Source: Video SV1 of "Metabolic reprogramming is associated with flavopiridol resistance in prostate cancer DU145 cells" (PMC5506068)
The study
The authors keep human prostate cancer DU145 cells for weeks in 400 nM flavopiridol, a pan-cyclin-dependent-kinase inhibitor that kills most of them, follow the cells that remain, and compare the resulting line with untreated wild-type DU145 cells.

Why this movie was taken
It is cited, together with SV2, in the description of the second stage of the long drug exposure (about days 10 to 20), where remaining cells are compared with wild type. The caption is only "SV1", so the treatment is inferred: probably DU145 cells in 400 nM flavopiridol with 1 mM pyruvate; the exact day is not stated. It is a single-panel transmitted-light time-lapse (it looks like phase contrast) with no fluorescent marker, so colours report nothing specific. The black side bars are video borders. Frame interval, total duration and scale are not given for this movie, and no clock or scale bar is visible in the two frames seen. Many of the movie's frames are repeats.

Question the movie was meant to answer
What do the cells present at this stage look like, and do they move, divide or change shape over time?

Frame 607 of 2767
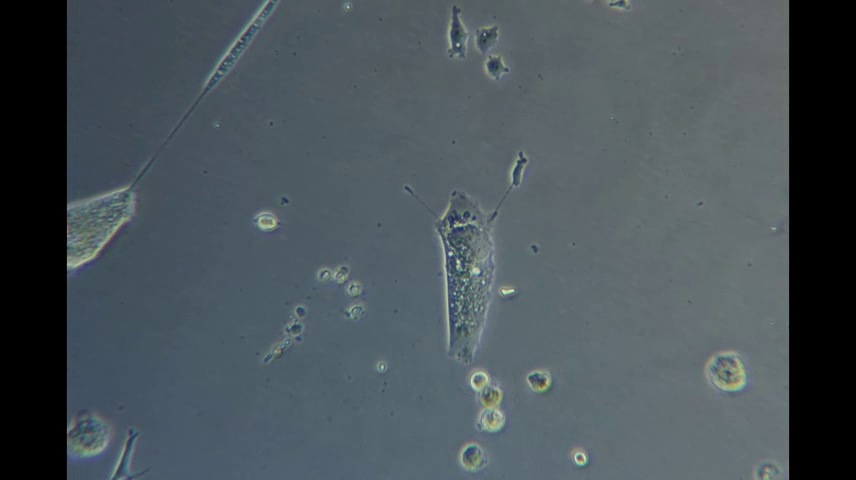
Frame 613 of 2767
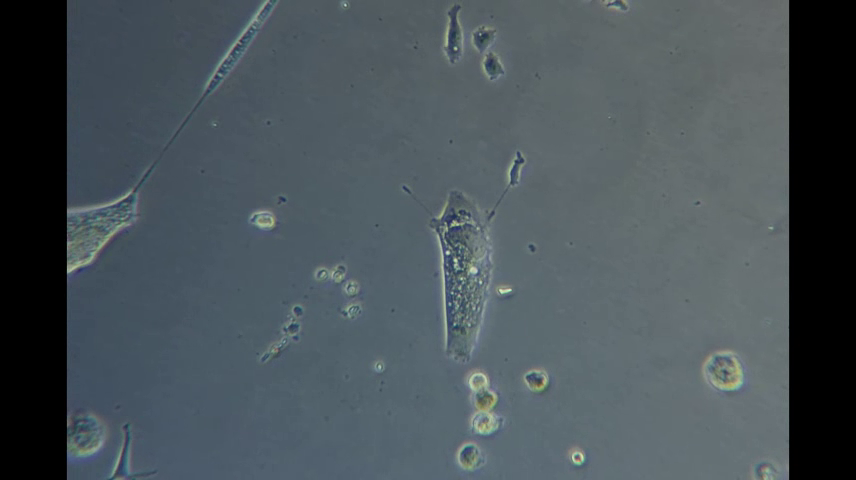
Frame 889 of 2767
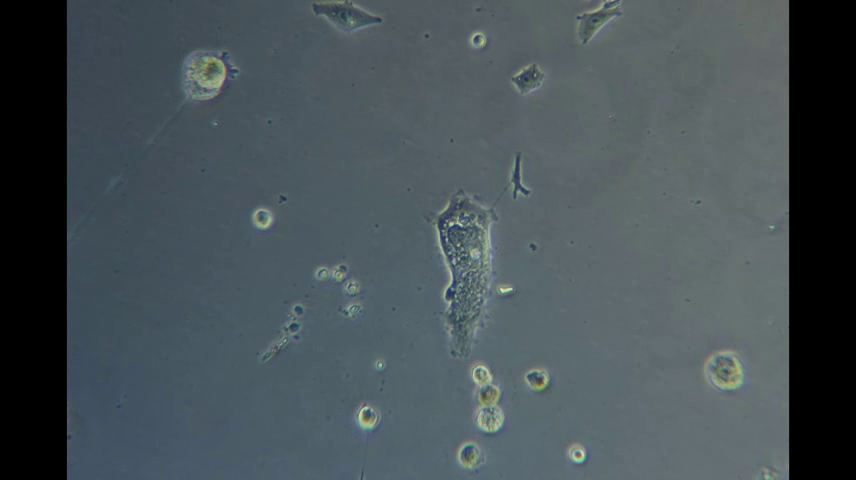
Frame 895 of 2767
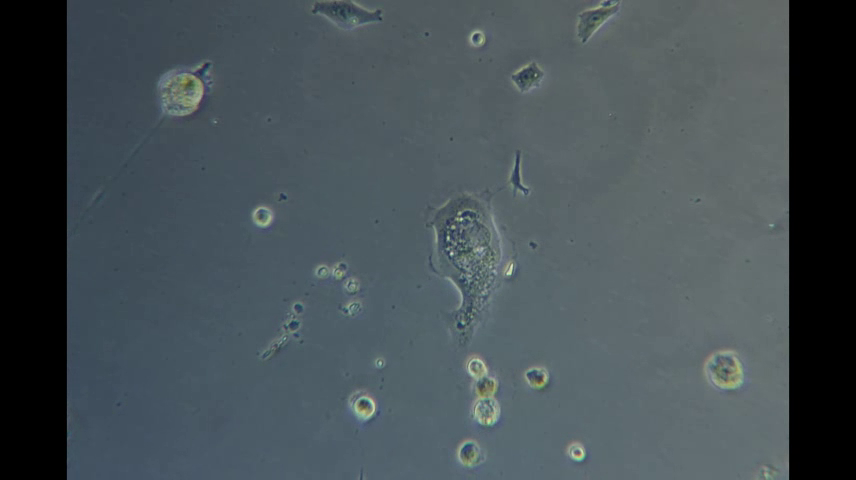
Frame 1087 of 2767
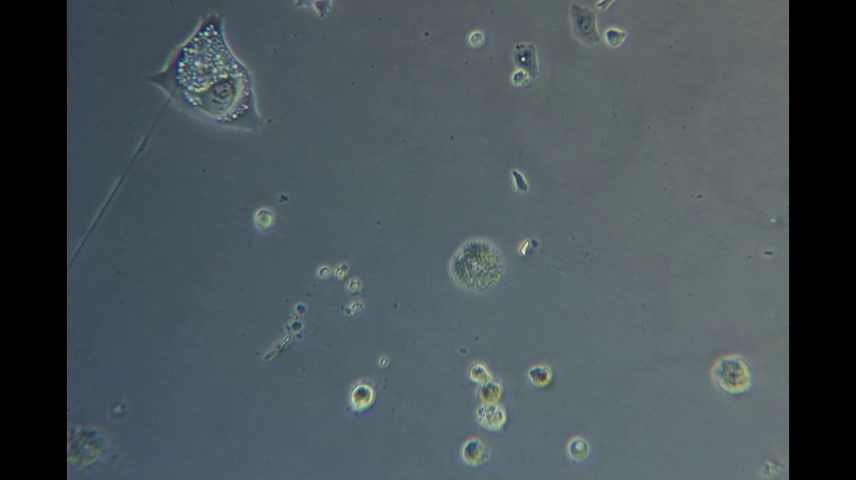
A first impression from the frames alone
A very long load-bearing tether recoils from both ends at different times. Seen: one strand spans more than a field between two large cells that appear nucleated. It stays straight while they move. The upper end is hauled back around 861-895, and the other end jumps back by more than a body length around 1496-1501. Inference: the strand stores elastic tension that can overcome adhesion, so the partners limit each other's migration. An unfinished cytokinetic bridge, a nanotube-like connection or a stretched contact all remain possible.

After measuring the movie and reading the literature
Tethered giant cancer cell snaps backward once
In one movie of drug-treated prostate cancer cells, one pair of giant cells crawls apart while joined by a single lengthening strand; one giant is towed along it once, and the other later flies backward once along the strand's line.

First, what is missing: this is one strand, one pair and one movie, unlabelled, with no cutting experiment and never both ends in one image. The tether and the lower snap are real (1 event). The upper 'recoil' is a gradual tow (1 event), not a jump.

The camera pans. Fixed debris rebuilds the scene: two joins are well supported (6 of 6 and 4 of 4 landmarks within 12 px); the 1096-1101 join has a clear whole-overlap match but only 1 of 3 good patches. The mosaics show a collinear strand, with end angles agreeing within about 1 degree. Length about doubles, from 380 px near 1100 to an inferred 780 px at 1496, or 1.6 field heights. It was shorter than a field at first and kinked at 651.

At 486-511 giant 1 is continuous with a broad granular process that thins to a strand by 541-591. This fits parts of a syncytium, or an unfinished division, being drawn apart better than a nanotube made by touch; the first joining is off-field.

From about 856 to 896 giant 2, rounded, glides about 100 px along the strand in many steps while debris is still to 891. A bead on the strand moves too. Giant 2 then respreads.

From 1446 to 1496 giant 1 crawls away. Between two sampled frames it then moves 203 px backward, 16.9 degrees from vertical against 16.2 for the strand, with debris at 0.0 px. None of 148 comparison steps is as large; the tracker's false jumps reach 112 px. Loss of front grip under a taut strand is the simplest reading, but tension, elasticity versus contraction, and the anchor are untested. Giant 1 also makes long branched tails with no partner, so a retracting tail held by an intermediate cell remains possible (0.25). That partners limit each other's migration is not shown.

The supplement legend confirms 400 nM flavopiridol, days 8-10, with syncytia and high motility. The text read and Figs 1 and 4 show no strand or recoil. Osteoclast fission (PMC3349023) has the same architecture, with compartments crawling apart on long tubes and returning. What is left as new is a single abrupt backward throw of one giant cancer cell: a mechanical variant of known behaviour, unreplicated (0 of 2 other movies, neither a fair test).

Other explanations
1) Stage shift, splice or flow for the snap: 0.03; debris 0.0 px on both sides. 2) Retraction of giant 1's own tail anchored on substrate or an intermediate cell: 0.25; supported by its other partnerless tails and by the vacuolated cell on the path; against it, the strand continues collinearly beyond that cell to giant 2 at 1396-1441. 3) Nanotube made by contact: 0.1; against it, the broad neck. 4) Late cytokinetic bridge: 0.25, overlapping the best explanation; a bead persists but no mitosis is seen in field. 5) Giant 2 drifting passively while rounded: 0.15; against it, it follows the strand, the bead moves too, and it respreads. The central giant collapsed from about 889, after the tow had begun.

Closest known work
Nearest: PMC3349023 (opened): osteoclast compartments migrate apart on thin tubes up to 150 um, approach again, break and refuse; some round up and reattach. Same architecture; left as new: one abrupt backward throw of a drug-treated giant cancer cell, not in the passages read. PMC2812493 (opened): epithelial bridges up to a millimetre, some formed by cells moving apart, retraction over hours. PMC5823655 (opened): migrating daughters stretch a bridge until it ruptures. PMC6414652 (opened): stretch, adhesion failure and sudden translocation, but the spring is matrix fibres. PMC8334289 and PMC6199859 (not opened): giant cancer cells by time-lapse.

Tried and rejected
Whole-field correlation locked onto vignetting, and single-patch matching was ambiguous across pans; both were replaced. Automatic step tracking is noisy, with false jumps up to 112 px. The legend gives 25 min per video second, but I do not have the file's frame rate and sampled differences show no clean repeat pattern, so no real-time speed is given; no scale either. No credible landmark match of the scene from 1641 to earlier fields, so later fate is unknown.

